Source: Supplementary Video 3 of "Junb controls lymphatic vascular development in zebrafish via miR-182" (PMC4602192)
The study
The authors inject zebrafish embryos with translation-blocking morpholinos against the two zebrafish Junb genes, junba and junbb, singly or together, and examine how trunk blood and lymphatic vessels form. The knockdown work uses the Tg(fli1:EGFP)y1 endothelial reporter line.

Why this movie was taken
Problems with the heart or circulation could affect vessel formation indirectly, so the heart region of live embryos was filmed. This movie shows one representative embryo at 48 hours post fertilization injected with junbb-MO1 (2 ng in the related experiment). Companion movies show a standard control morpholino, junba-MO1, and both morpholinos together. It is a single-panel, transmitted-light view without fluorescence; no marker is visible. The file has 281 frames of 320 by 240 pixels, about 171 of them distinct, so some are repeats. Frame interval, playback speed and scale are not given, and no clock or scale bar is printed.

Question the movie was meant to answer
What do the heart region and its beating look like in an embryo injected with the junbb morpholino?

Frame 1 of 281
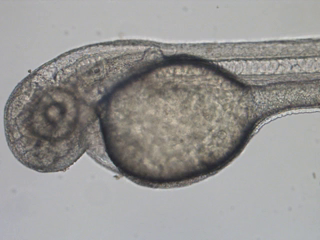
The heart of this 48-hour zebrafish embryo lies in the narrow, translucent pericardial space between the underside of the head and the front of the yolk. At this age the zebrafish heart is normally a looping tube with two chambers. Blood returning across the yolk through the common cardinal veins enters the atrium, passes to the ventricle, and leaves through the outflow tract toward the pharyngeal arches and dorsal aorta. Pacemaker cells at the venous end start each wave of contraction, typically two to three per second. Oxygen still reaches such a small embryo by diffusion, so it can survive a poor heartbeat, but flow itself shapes vessels. The experiment therefore asks whether blocking junbb translation disturbs the pump, which could alter trunk vessels indirectly.

Gross anatomy looks largely intact: the eye with its lens, the otic vesicle, a probable pectoral fin bud above the yolk, the vacuolated notochord and the yolk extension are all recognisable. The pericardial wall lies close to the yolk rather than ballooning outward, which argues against marked oedema, a common sign of heart failure in zebrafish. The sparse pigment probably reflects chemical suppression or slight delay. The chambers are hard to resolve, and one still frame cannot show whether they beat.

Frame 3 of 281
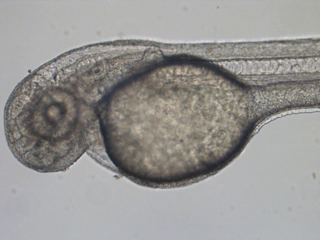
The heart is probably refilling over these three frames, although too little of a cycle passes to call it a beat. Inside the pericardial space the tissue lying against the front of the yolk darkens slightly, as a chamber taking in red cells would. Part of a filling phase is all that so few frames can be expected to hold at two to three beats per second, so the absence of a visible stroke is no sign of arrest.

The blood itself is a better clue that the pump works. In the dorsal aorta, just beneath the notochord, the red cells blur together, as they would while moving too fast to be resolved. Along the ventral rim of the yolk, fine dark grains creep toward the head end, the direction venous blood takes to reach the atrium. The eye and the body wall hold still, with no muscle twitch, probably because the embryo is anaesthetised. The pericardial wall keeps its close, unswollen outline.

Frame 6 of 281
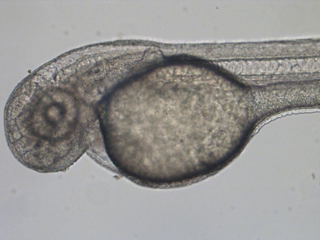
The heart is still filling, and blood is visibly circulating around it. The tissue against the front of the yolk goes on darkening, which probably means a chamber there is gaining red cells, while the pericardial wall barely moves.

In the dorsal aorta the cells have slowed enough to appear as separate dark and light beads, and they move tailward beneath the notochord. The wave of flow from the previous ejection is therefore dying away while the heart refills. The changing grain on the front flank of the yolk is also blood rather than yolk: yolk is a dense store that should not reorganise this quickly, and the rear of the yolk holds its pattern. In zebrafish of this age the common cardinal vein spreads venous blood in a broad sheet over the front of the yolk on its way to the atrium, and grains along the ventral yolk rim move toward the heart, as that route requires.

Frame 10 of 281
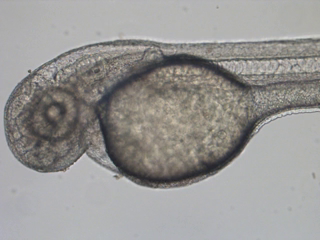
The heart now contracts, and the chamber lying against the yolk appears to empty first. The tissue there turns abruptly from a dark, fairly smooth patch to a paler, coarser one, while the tissue nearer the head darkens. Blood passing from one chamber to the next would produce these opposite changes. The yolk-side chamber is probably the atrium, which lies at the venous end, and the head-side part the ventricle, though the boundary between them is too faint to be certain.

The dorsal aorta supports that order. Its red cells are now at their slowest, beading distinctly and creeping tailward almost to a halt, so the ventricle has not yet ejected. Stationary beads are what the artery should hold at the end of ventricular filling. Venous blood keeps creeping toward the heart along the ventral yolk rim, so the inflow does not stop with the arterial flow.

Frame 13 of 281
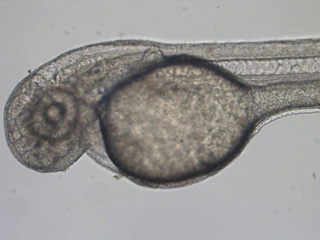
The heart ejects: a surge of blood enters the dorsal aorta just after the yolk-side chamber has emptied. The beaded red cells beneath the notochord lose their outlines and merge into a uniform streak, as cells moving too fast for the camera would. This follows the contraction seen a few frames earlier by a small fraction of a cycle, the order expected if the atrium fills the ventricle and the ventricle then drives blood into the artery.

The tissue against the yolk meanwhile loses its coarse, pale look and begins to darken, so that chamber is probably relaxing and taking in the next load of venous blood. One full cycle has now been seen: slow filling, quick emptying, ejection, and the start of refilling. The sequence of atrium and ventricle is inferred from these linked changes rather than from clearly outlined chambers. How much blood each stroke moves cannot be read, and the frame interval is unknown.

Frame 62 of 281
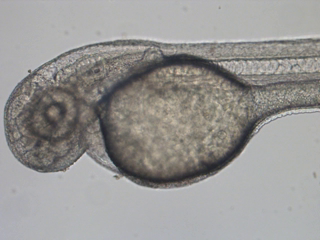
The heart has kept beating at an even pace, nearly four beats since the last note, and each beat still drives blood into the trunk. Over the last dozen frames the yolk-side chamber darkens as it fills, turns abruptly paler and coarser as it empties, and starts to darken again. The dorsal aorta keeps step: its red cells slow from a blur to distinct, tailward-creeping beads during filling, then blur again as the next ejection arrives.

Pacemaker cells are therefore driving regular contraction that ejects blood. If playback is real time at 25 to 30 frames per second, the rate is about 2.0 to 2.4 per second, close to the 142 per minute measured in another 48-hour embryo (PMC8589177), but the timing is not documented. Just beneath the aorta, blood in the posterior cardinal vein runs headward more steadily, and over the front of the yolk it descends in a broad sheet and then turns toward the heart. The circuit is thus open in both directions, and the pericardial space has not widened.

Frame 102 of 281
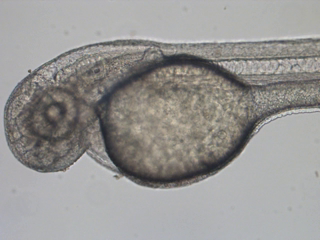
The heart holds the same cadence, and its output still reaches the trunk about three beats after the last note. The yolk-side chamber again darkens gradually, empties abruptly and begins to refill within a dozen frames. In the dorsal aorta the blurred red cells slow to beads as the chamber fills, then blur once more near the end, just after it empties. In zebrafish of this age, each pacemaker impulse spreads through coupled heart muscle cells, where calcium entry triggers contraction, and the repeated link between chamber and artery suggests that this wave is crossing the heart in order on each beat.

Venous return can also be followed. Blood in the posterior cardinal vein moves headward, that on the yolk flank moves ventrally, and that on the yolk's ventral rim moves toward the heart. The pericardial wall lies as close to the yolk as before, though oedema would probably take hours to develop. This junbb-morpholino embryo therefore shows no obvious pump failure, although stroke volume is not measured.

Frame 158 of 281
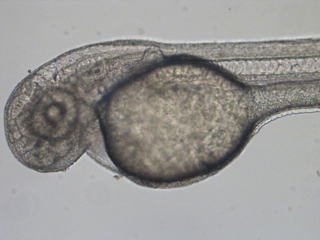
The heart is still beating at the same cadence, with no sign of tiring. This dozen frames opens with the yolk-side chamber emptying; it then darkens as it refills and is just starting to empty again at the end. The aorta beneath the notochord answers with a blurred surge soon after the emptying, followed by slowing to distinct red cells that creep tailward. Pacemaker firing and calcium-driven contraction of the heart muscle are therefore probably maintained in this junbb-morpholino embryo.

Blood leaves for the trunk and comes back: it runs headward in the posterior cardinal vein, down the front flank of the yolk, and forward along the yolk's ventral rim. Continuous return with pulsed delivery is what a working closed circuit should show. The pericardial wall lies just as close to the yolk and fluid has not collected, although a short recording is a weak test of slow swelling.

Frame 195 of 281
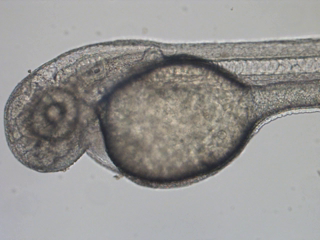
The heart continues to beat in the same rhythm, and the circulation is in the same state as in the last note. The yolk-side chamber empties early in this dozen frames, refills through most of them and is full again by the end. The dorsal aorta shows its surge shortly after the emptying and then slows to beaded cells. The beat that closes this interval is at almost the same point of its cycle as the one that opened it, which fits a steady pacemaker.

Blood still flows tailward in the aorta, headward in the vein beneath it, and toward the heart along the ventral rim of the yolk, so no backing-up of venous blood is apparent. The pericardial wall has not moved outward. Persistent beating with perfusion of the trunk and no oedema argues against gross heart failure in this junbb-morpholino embryo. It does not exclude a somewhat weaker stroke, since the volume ejected per beat is not measured.

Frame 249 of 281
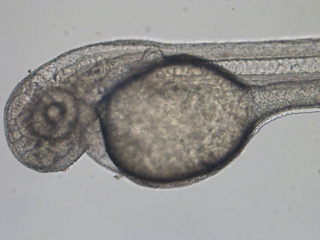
The heart is still beating, and the tissue around it has settled into no new state. Over about a dozen frames the yolk-side chamber darkens as it fills, then turns abruptly paler and grainier in the second half as it empties. The dorsal aorta slows to beaded cells over the same stretch and blurs with a new surge at the end. The grainier look is therefore the emptied phase of the beat rather than a lasting change, and the ejection that follows it reaches the trunk as before.

The close-fitting pericardium carries weight beyond this short recording, because the zebrafish heart normally starts beating at about 24 hours and so has had roughly a day in which failure could show. A severely failing heart would often have begun to let fluid collect by now, although oedema can appear later. With blood visibly passing out along the aorta and back along the vein, gross pump failure after junbb morpholino injection is unlikely. A mild loss of output would need comparison of flow with control embryos.

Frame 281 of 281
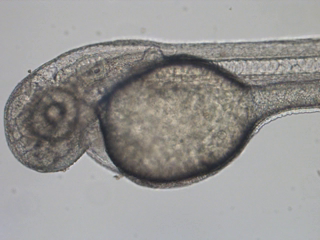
The heart is still beating as the recording ends, and it still perfuses the trunk. In the last dozen frames the yolk-side chamber empties, looking coarse and pale, and then refills and smooths, ending dark. The smooth look at the close is thus a filled chamber in another phase of the beat, not thinning or loss of blood. A surge passes down the dorsal aorta just after the emptying, and by the last frame its red cells have slowed to beads again. Venous blood keeps moving headward beneath the aorta and toward the heart along the ventral yolk rim.

The pericardium remains close-fitting to the end, with no visible oedema. Pacemaker firing, contraction and circulation therefore persist after junbb morpholino injection. If trunk vessels form abnormally in such embryos, heart failure or absent flow is an unlikely cause. A moderately weaker stroke could still contribute, because stroke volume is not measured, and the degree of knockdown is not shown.

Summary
The heart of this 48-hour junbb-morpholino embryo beats throughout the recording and drives a complete circulation. It makes about 22 beats over frames 1–281, one every 12.4–12.5 frames, with no dropped beat, pause or progressive slowing. If playback is real time at 25–30 frames per second, that is about 2.0–2.4 beats per second, but the file does not establish it; 142 per minute was measured in another 48-hour embryo (PMC8589177). In each cycle the chamber against the yolk darkens gradually as it fills, then turns pale and coarse abruptly as it empties, while the head-side part of the heart darkens. About a fifth of a cycle later a surge passes tailward down the dorsal aorta. This order probably records atrium, ventricle and artery in turn, started by pacemaker cells at the venous end, where they have been located at two days (PMC3473062). Between surges the aortic red cells slow almost to a halt. Blood returns headward more steadily in the posterior cardinal vein beneath the aorta, spreads ventrally over the front of the yolk in the common cardinal vein, and runs forward along the ventral yolk rim toward the heart. The pericardial wall rocks very slightly with each beat but has not moved outward by the end, and there is no visible oedema.

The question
The movie answers it well for beating and circulation. The heart region has a close-fitting pericardium and a sustained, regular beat. Frames 1–13 show filling, emptying and the following aortic surge, and the same coupling recurs through frame 281. This argues against cardiac arrest, gross pump failure or absent trunk flow as an indirect cause of vessel defects. The control embryo of the companion movie beats about every 12.0 frames, so this one is about 4% slower if both play at the same speed; one embryo each cannot show whether that is an effect. The control shows the same pulsed aortic flow and the same venous route over the yolk. The movie does not clearly outline atrium, ventricle, valves or looping, and gives neither stroke volume nor absolute rate. The degree of junbb knockdown is not shown.

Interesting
First, the aorta nearly stops between beats while the vein beneath it flows more steadily. Compliance and resistance of the small vessels between them probably damp the pulse. I am confident of the pattern and less sure of its cause. High-speed imaging of gata1:dsRed red cells in both vessels, in morpholino and control siblings, would give velocities and show whether junbb loss alters flow or wall stiffness.

Second, individual cycles differ by a frame or two. This could be true beat-to-beat variation, but repeated frames are the likelier cause, since only about 7–8 distinct images fall in each beat. High-speed recording with known timing, combined with calcium imaging of both chambers, would separate rhythm from sampling and test whether the atrium leads the ventricle as the linked changes suggest.

Third, the embryo may be slightly delayed. Its sparse pigment is not evidence for this, because the control embryo is equally pale, probably through chemical suppression. But its head bends close to the yolk, the yolk looks deeper than the control's, and the pectoral fin bud looks smaller. My confidence is low, since orientation differs and scale is not given. Head-trunk angle and fin stage in many siblings would show whether vessel comparisons need matching by stage.

